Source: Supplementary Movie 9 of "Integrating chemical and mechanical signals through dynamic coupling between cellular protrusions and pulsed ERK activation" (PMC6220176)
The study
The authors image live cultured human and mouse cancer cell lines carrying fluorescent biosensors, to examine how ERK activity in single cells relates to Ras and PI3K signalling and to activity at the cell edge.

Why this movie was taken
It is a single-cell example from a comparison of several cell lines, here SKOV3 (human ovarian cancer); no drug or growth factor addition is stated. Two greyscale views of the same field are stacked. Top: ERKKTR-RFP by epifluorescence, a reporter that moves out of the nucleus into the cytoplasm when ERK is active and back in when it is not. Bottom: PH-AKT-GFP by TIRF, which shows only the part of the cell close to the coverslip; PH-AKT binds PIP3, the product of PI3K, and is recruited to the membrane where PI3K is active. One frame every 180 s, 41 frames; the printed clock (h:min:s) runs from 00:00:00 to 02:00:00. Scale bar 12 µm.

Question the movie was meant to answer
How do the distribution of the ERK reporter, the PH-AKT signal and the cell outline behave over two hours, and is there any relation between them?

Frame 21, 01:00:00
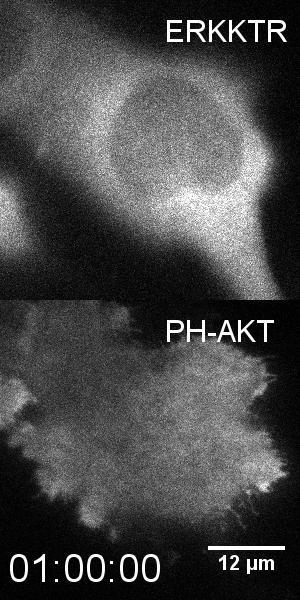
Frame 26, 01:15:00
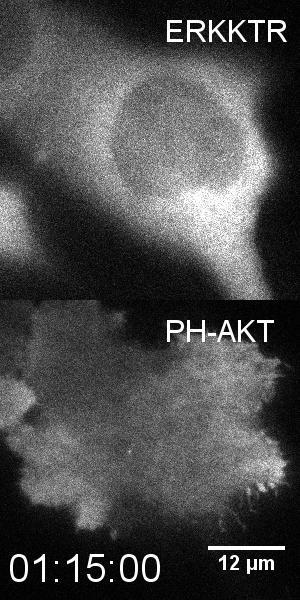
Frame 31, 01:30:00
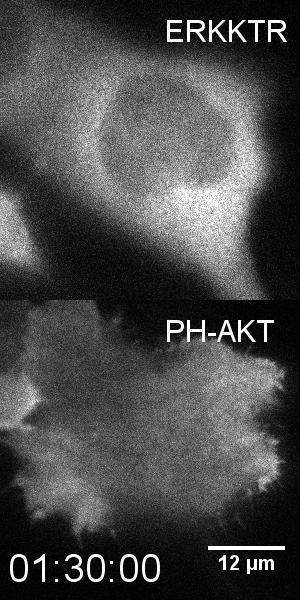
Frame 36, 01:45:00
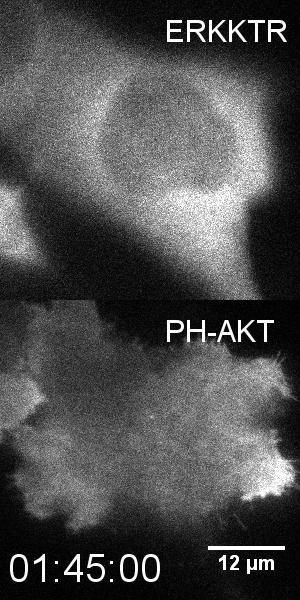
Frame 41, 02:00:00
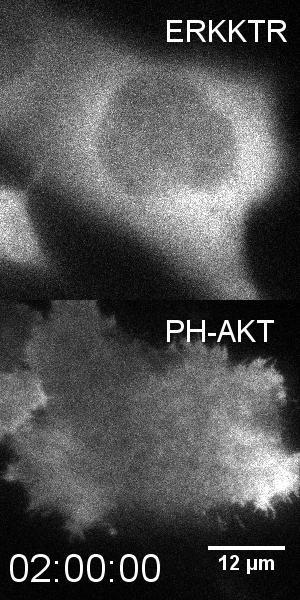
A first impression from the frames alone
PI3K episodes at one lobe switch from brief to persistent and expanding. Seen: PH-AKT at the lobe rises and fades around 00:15-00:18, 00:45-00:48 and 01:12. The episode starting near 01:33 does not end: it flickers at 01:42, stays bright to 02:00, spreads inward and widens the lobe. Inference: the site may pass from excitable bursts to a self-sustaining polarised state, perhaps once the patch exceeds a critical size or the other edge sites have faded. Only one such transition is seen, and tighter basal contact could contribute.

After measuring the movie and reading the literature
One cell-edge signal outlasts three earlier bursts
At one lobe of one ovarian cancer cell, three short bursts of PI3K signal fade within about 12 minutes and the next stays bright for at least 27 minutes while growing, but the recording stops before its end and comparable long signals in other cells of this line often fade, so a lasting switch is not shown.

One test the claim needs cannot be run: the movie ends while the lobe is bright, there is no membrane marker, and there is one event in one cell. Whether the state is self-sustaining is therefore untested.

What is seen is sound. The lobe on the right of this SKOV3 cell brightens with the PIP3 reporter at 00:15, 00:48 and 01:09 and fades each time; from 01:33 it stays bright for at least 27 min and its bright area grows to 116 um2 as the tip advances about 3 um. A separate patch-tracking count agrees: 36 min for the last event, 24 min or less for the rest. Centre, upper lobe and neighbour do not change, so this is local. Saturation and the image border make late values lower bounds. The volume proxy does not explain frames 33-38, but it also rises in frames 40-41, so part of the final growth may be thickness. The episodes also merge at a lower threshold, peaks already grow beforehand, and the last episode dips midway.

Other cells give mixed evidence. In seven unperturbed SKOV3 cells, 22 local runs of at least 27 min end within the recording, 14 of them in one cell, and in Movie 3, the one two-hour cell divided by a membrane marker, a side bright for about an hour weakens before returning (also printed in Supp. Fig. 1f). That speaks against reading 27 min as permanence. Against my own reading, whole patches do not form a smooth range of durations: of 63 events, most are short, two last 30-60 min, and one in each of four cells lasts the whole movie. Stable patches may be a real class, but these four were already on at the first frame, so none shows a change from brief to lasting.

Six sites in four of the seven cells do show two or more short bursts followed by a run of 27 min or more, so the sequence is not peculiar to this cell. The idea that bursts build towards the last one fails: it is the longest at 7 of 34 sites, 8.4 expected. The suggested trigger, fading of other sites, is not seen.

The paper's Fig. 2g shows this cell but stops at 90 min, and its rise-detecting method cannot show a plateau. Its simulated patches are all transient. Stabilisation of transient protrusions is known from models and Dictyostelium. I read this as a long burst, possibly the start of spreading: a known kind, low interest.

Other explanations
1. True switch from excitable bursts to a self-sustaining polarised state: about 0.17. For: at least 27 min, growth, advance; 4 of 7 other cells hold a patch throughout. Against: gradual ramp, dip, reversal in Movie 3 (1 of 1 membrane-normalised 2-h cell), 22 long site-runs that end. Critical size: untested.
2. Basal contact, folding or cell volume as the main cause: about 0.13. For: no membrane marker; ERK reporter also rises in frames 40-41. Against: it does not rise in frames 33-38; PH:Lyn is raised on lobes in Movies 2 and 3, two other cells.
3. Fused bursts at 3-min sampling (peaks near frames 34, 36 and 40-41): untested; compatible with the best explanation and included in it.
4. Gain, bleaching, drift: under 0.03.
5. Remaining 0.07: other. The proposed trigger 'other edge sites have faded' came out against: the upper lobe stays at 1.7-1.9x.

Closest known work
Nearest opened: PMC6413885. Same: lowering the threshold of an excitable Ras/PI3K-type network gives broad, sheet-like protrusions and, it recalls from earlier work, changes of migratory mode. Differs: imposed perturbations, Dictyostelium.
PMC6799977 (opened): model and wild-type Dictyostelium with come-and-go protrusions or a stable front; transition set by protrusive strength.
PMC3914813 (opened): excitable actin model in which transient lamellipodia become stable; notes that a stabilised one may take over direction; no PI3K.
PMC6432713 (opened): excitable Ras/PIP3 domains with size and lifetime measured; PIP3-PTEN bistability; Dictyostelium.
PMC8963884 (abstract only): persistent migration in RPE1.
Left as new: one unperturbed, censored example in an SKOV3 cell, 1 of 1. Fibroblast PI3K hot-spot work that I recall was not returned by searches 28, 29, 32 and is an untested lead, so novelty is not established.

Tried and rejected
Wide edge-band mean: diluted the patch (lobe band only 1.0 to 1.5) and hardly shows the episode. ERKKTR C/N from simple boxes: drifts with nuclear movement, not used; no ERK claim is made. Colour-map inversion for Movie 3 failed (inferno, plasma, gnuplot2), so a red+green proxy was used and then compared by eye with the printed Supp. Fig. 1f. 'Durations form one continuous distribution': rejected at the level of whole patches after a check, kept only for local sites. 'Peaks grow before persistence' as a general rule: rejected, 7 of 34 sites against 8.4 expected. Whole-cell brightening: rejected.

